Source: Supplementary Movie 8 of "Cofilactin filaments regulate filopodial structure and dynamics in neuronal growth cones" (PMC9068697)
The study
The authors use fluorescence imaging and cryo-electron tomography of cultured rat hippocampal neurons (from E18 embryos) to examine how the actin-binding proteins cofilin and fascin are arranged along filopodia, the thin protrusions of the growth cone, and how this relates to filopodial movement.

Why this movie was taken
It is part of the live-imaging description of filopodial behaviour, with no drug treatment described. It is a single-panel, zoomed-in view of filopodia from a whole-cell movie. The neuron expresses EGFP-cofilin (shown red) and tdTomato-Lifeact, a small peptide that binds filamentous actin (shown green); these are pseudocolours, and overlap looks yellow. It was imaged at room temperature on a Zeiss Airyscan 2 system. The source movies have one image every 3 s for 10 min; this file is a 31-frame excerpt, presumably at the same interval. No clock or scale bar is printed in the frames shown.

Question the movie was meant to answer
How do filopodia move and change shape along their length over time, and where are the cofilin and actin signals as they do so?

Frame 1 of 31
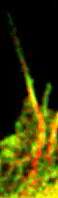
The leading margin of a neuronal growth cone is probing its surroundings with filopodia, each a membrane finger stiffened by parallel actin filaments with their growing ends at the tip. In growth cones generally, actin is added at the tip while the bundle flows rearward, so a filopodium lengthens or shortens according to the balance, and its rooted base is finally severed and recycled. Fascin cross-links the filaments tightly; cofilin binds ADP-actin, shortens the helical twist and can sever filaments. Purified fascin is pushed out of cofilin-coated stretches, which locally unbundles the filaments [PMC10949937], so the two may occupy different lengths of a bundle, and the movie asks whether cofilin's position matches where filopodia bend or move.

Here one long filopodium reaches well beyond the veil, and its bundle continues as a gently curved root inside the growth cone. EGFP-cofilin dominates parts of that root, Lifeact is stronger just outside the margin, and a weaker cofilin-rich stretch lies farther out, so cofilin is not confined to the base. The tip is faint in both, probably because few filaments remain there. A short neighbour is mostly Lifeact-labelled, while another root beside it is cofilin-rich. Lifeact competes with cofilin for actin [PMC7717565], so low Lifeact need not mean little actin. One frame cannot show growth or retraction.

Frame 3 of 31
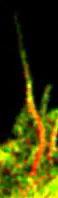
The long filopodium is swinging sideways, probably without much change in length. Over about 6 s, if the interval is 3 s, its outer shaft turns toward the short neighbour while the part just beyond the veil bows slightly the other way. The result is a clearer bend where the Lifeact-bright shaft passes into the cofilin-rich stretch leading to the root, which also curves more strongly. One explanation is that cofilin-decorated actin, probably poor in fascin, makes a more compliant segment that lets the stiffer outer bundle pivot. Myosin pulling or actin flow moving the root could do the same, and co-location alone cannot tell these apart.

The bright Lifeact stretch lies slightly nearer the base, hinting at rearward flow. The tip almost vanishes midway and then returns, so focus may contribute to its faintness, not only the few filaments I suggested. Beside the short filopodium, the veil margin gains Lifeact signal, suggesting local actin assembly or ruffling.

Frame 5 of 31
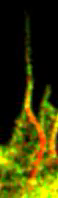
The long filopodium keeps pivoting toward its short neighbour, faster in the second half of this interval, and now stands almost upright with little change in length. Its outer shaft stays fairly straight, with only a slight bow, while the part just beyond the veil shifts a little the other way. Bending therefore concentrates into a sharper elbow where the cofilin-rich root meets the Lifeact-bright shaft. This strengthens the idea of a stiff, probably fascin-linked outer bundle turning on a more compliant or actively pulled base, though force from the root could still be the cause.

That cofilin–Lifeact boundary lies slightly nearer the growth cone body, as rearward flow would predict, whereas the outer cofilin patches are too changeable to track. The side-by-side signals in the shaft may reflect movement between channel exposures.

The veil climbs the short filopodium's flank and its Lifeact-rich edge meets the shaft. That filopodium's tip barely moves, so its free part shortens mainly because the veil advances, probably through branched-actin assembly.

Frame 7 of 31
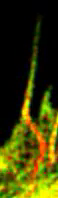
The long filopodium keeps pivoting at a steady pace and is now past upright, leaning toward its short neighbour on a nearly straight shaft. Almost all the added bending is taken up at the elbow, which shifts toward the growth cone body, mostly in the second half of the interval. The hinge seems to travel with the bundle, consistent with rearward flow. The opposite curve deeper in the cofilin-rich root also moves rearward, and faster than the elbow, so a bend is passing down the root rather than the whole shape sliding back. The exposed shaft shows no clear change in length, so tip assembly cannot be read from it.

The sharpest turn includes a stretch carrying both signals, just outside the most cofilin-dominated root. That fits a mechanical transition between differently organised actin, but rearward pull compressing a curved root could also tighten the bend.

Lifeact-labelled veil still rises on the short filopodium's far flank while its tip stays nearly in place, so lamellar actin continues to engulf that side. Between the two filopodia the veil instead withdraws, exposing more of the facing flank.

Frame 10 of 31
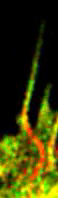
The bend deep in the cofilin-rich root is now sharpening as it travels inward, while the pivot of the long filopodium comes to a stop. The shaft leans about 4 degrees farther toward the short neighbour in the first step, then holds its tilt and stays straight. The root's deeper curve moves steadily rearward and tightens from about 30 to nearly 50 degrees as its inner end turns more oblique, giving a pronounced S-shape. Rearward flow probably compresses a compliant cofilin-decorated bundle until it buckles, although uneven myosin pulling could do the same.

The faint tip retreats about as far as the elbow, more than the extra tilt explains. The shaft therefore seems to be carried back nearly as a unit. Cofilin still spans the elbow and reaches the lowest part of the shaft.

Beside the elbow, the veil draws back and a small Lifeact-labelled bulge appears midway and persists, perhaps a local actin protrusion or a veil remnant. The veil between the two filopodia withdraws further, and the short filopodium's thin end is more exposed, so its engulfment has paused.

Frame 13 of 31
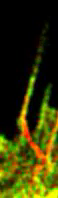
The cofilin-rich root is folding more sharply inside the growth cone. Its deep curve tightens from just under 50 to nearly 70 degrees, becoming an angular kink, while the stretch between elbow and kink straightens. The kink is carried slightly rearward and toward the neighbouring root until the two seem to meet, and the segment beyond it becomes fainter and more oblique. Continued compression by actin flow would explain this, as would lateral pulling, perhaps by myosin or cross-links between the roots; the meeting may be only overlap.

The elbow barely moves, and the shaft tilts only slightly more. The bright Lifeact stretch at the elbow no longer moves rearward, so the shaft has stopped being carried back while the kink inside keeps travelling: the bend is moving along the root. Cofilin covers the elbow and lower shaft to about the same height as before the elbow stopped. The outer shaft dims and looks patchy; fewer filaments or defocus could cause this.

The veil continues to retreat from the short filopodium's flank facing the long one, exposing more shaft while its tip stays put.

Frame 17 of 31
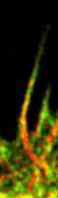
The long filopodium's root and its neighbour's root now cross or join deep in the growth cone, and the kink at that point drifts only slightly rearward. Two inner ends run on from the crossing: the long root's own oblique segment and the inner part of the neighbour's root. The oblique segment varies from image to image, being well joined in the middle of the interval. In the last image the cofilin signal between it and the kink dips to less than half, though still above the surroundings, while the outer root lines up with the neighbour's inner end. Thinning or partial severing of a sharply bent, cofilin-decorated bundle could do this, but so could a small focus shift, and one image does not show a break. The new alignment fits cross-linking between the roots, without excluding overlap.

The elbow meanwhile rounds, spreading its bend into a smooth arc, before the signal dips, so it does not need a break to relax. The shaft keeps nearly the same length and tilt. Cofilin's share of the lower shaft's signal rises slightly, with little change in cofilin itself, so new binding is not clear.

The bulge beside the elbow flattens against the shaft. Veil looks thinner between the short filopodium and the neighbouring root in the last image only.

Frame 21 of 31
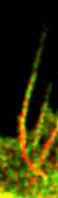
The long filopodium's root stays joined to, or closely overlies, its neighbour's root, and the meeting point moves rearward and toward the long filopodium's side. The thin spot in its oblique inner segment fills in again: by the middle of the interval the root runs into that segment almost as brightly as before, so the earlier dip was not a lasting break. At that moment the two roots touch side by side, each with its own inner end, like an X. By the last image the oblique segment is faint and the signal runs mainly into the other inner end, a short sideways hook. Alternation between two inner ends suggests roots that touch or are cross-linked while flow or myosin moves the joint, though changing focus could contribute.

The elbow persists as a gentle angle, while the root just inside it straightens and the outer shaft swings back slightly. Cofilin remains strong through the elbow and lower shaft, so cofilin decoration alone does not dictate sharp bending.

Lifeact-labelled veil fills in on the outer side of the long filopodium's base, suggesting renewed lamellar assembly there. The short filopodium's faint tip dims briefly but holds its place.

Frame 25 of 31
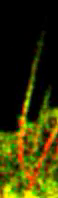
The long filopodium's root is straightening while the joint with the neighbouring root is drawn farther rearward. The sideways hook disappears in the first half of the interval, leaving the two roots in a Y on a shared stem that points toward the growth cone body. The curved stretch from the long root to the joint is brightest midway. By the last image it has dimmed to roughly a third of that level, still above the surroundings, and the neighbour's stretch has dimmed too. Both bundles are therefore weaker, or less in focus, where they meet, and severing cannot be told from a dip in signal. Rearward flow probably draws the joint inward and pulls the root straight; disassembly of the bundles' rear by cofilin is possible.

The shaft hardly changes tilt, so the gentle elbow is holding its angle without obvious pull from the joint. Its faint tip looks slightly shorter, within the tip's usual flicker.

Lifeact-labelled veil grows from the short filopodium's flank and bridges to the long one, and it rises on the long filopodium's outer side, burying both bases. Lamellar assembly has therefore reversed the earlier withdrawal, while the short tip stays nearly in place.

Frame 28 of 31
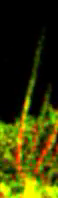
The long filopodium's root remains linked to the shared stem, whose inner end is being swallowed by advancing central actin. The curved connection is bright again in the first image of the interval, so its earlier dimness was not a loss, and it stays visible but fainter afterward. The neighbour's root fades where it meets the joint and shows a short gap by the last image, too brief to tell detachment from a focus change. The stem merges into dense, strongly labelled central actin, which may hide or be dismantling the rear of the bundles.

The root's inner part swings slightly away from the neighbour, bringing it closer to the shaft's line and leaving only a shallow curve at the old elbow. Weaker lateral pull from the joint could explain this, and cofilin still dominates the straightened root, so decoration alone does not impose a bend.

The Lifeact-rich veil advances along the long filopodium's outer flank, first away from it and then, mostly in the last step, beside it. Lamellar assembly thus buries more shaft while both tips hold roughly steady.

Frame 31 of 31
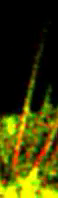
The long filopodium loses almost all its remaining elbow as its root swings farther from the neighbouring root, bringing root and shaft onto nearly one line. Only a short, faint hook still leads toward the shared stem, so weakening lateral pull probably lets the root straighten. Cofilin still dominates it, so decoration may make a bundle easier to bend, but force or attachment seems to decide whether it does.

The neighbour's root is bright and continuous with the stem again, so its gap did not last. Dense central actin, labelled by both markers, forms a peak reaching up to that root, probably gathering around its rear.

On the long filopodium's outer flank, the veil edge advances in every step. A Lifeact-rich thickening forms there, rounds up, then extends rearward, suggesting a ruffle folding back. Cofilin signal also climbs in it, which could reflect binding to ageing actin or simply thickness; Lifeact has reached the top of the display range there, so the balance between the two cannot be read. The short tip stays put; the long tip is too faint to judge.

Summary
A filopodium is a bundle of parallel actin filaments rooted in the growth cone. In growth cones generally, actin is added at the tip, flows rearward and is dismantled at the base. At 3 s per frame, the long filopodium swung nearly 30 degrees toward its short neighbour in the first 21 s, then only a few degrees more. Its shaft stayed fairly straight while bending concentrated in an elbow near the veil and in an opposite curve deeper in the cofilin-rich root. That deep curve travelled rearward for about 45 s, by roughly a third of the exposed shaft's length and more than twice as far as the elbow, tightening from about 20 to nearly 70 degrees: a bend wave passing down the root. From about 36 s the kink met the neighbouring root, and the two stayed in contact or overlap, with flickering inner ends, while the joint was drawn rearward. By 90 s the elbow had opened, and root and shaft were nearly collinear. Meanwhile the veil withdrew, then advanced over both bases. Rearward flow, myosin pulling and links between roots probably supplied the forces, but none was measured.

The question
The movie answers the descriptive question well, but cause only partly. The filopodium moved by pivoting at its base on a straight shaft, while an S-shaped bend formed in and travelled along the cofilin-rich part of the bundle. Frames 1 to 7 show bending concentrating at the elbow, near the transition from Lifeact-rich shaft to cofilin-rich root; frames 7 to 13 show the deep curve sharpening within the root. Cofilin dominated the root and reached the lower shaft, without a clear spread up it; Lifeact was relatively stronger farther out, with weaker cofilin there too. By frames 25 to 31 the cofilin-rich root was nearly straight, so cofilin may permit bending but does not impose it. In purified bundles, cofilin-coated stretches lose fascin and become locally unbundled [PMC10949937], which could make the root compliant. Fascin is unlabelled here, Lifeact competes with cofilin for actin [PMC7717565], and this is one filopodium.

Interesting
First, the deep bend outran the elbow (frames 1 to 16), so the root did not simply slide back as a fixed shape. I am confident of the movement; buckling of a compliant cofilin-rich stretch under flow is a guess. Actin speckles on the bundle would show whether material moves with the bend, and blocking myosin would test the force.

Second, neighbouring roots appear to join and pull on each other (frames 13 to 31), so one filopodium's base could steer another's. I am moderately confident of the contact, less of a mechanical link. Cutting one root with a laser should make the other recoil; three-dimensional imaging or tomography could reveal cross-links.

Third, the sharply kinked root showed no lasting break. Its inner segment dimmed near 48 s but recovered within about 6 s, and later dips in its link to the joint were also brief or partial. Another filopodium filmed in this study does break in its cofilin-rich bundle, leaving a gap that widens and persists. Comparing kink angle, cofilin density and tension in both cases could show what decides between bending and severing. Late loss at the rear stays open here, because bright central actin covers it.

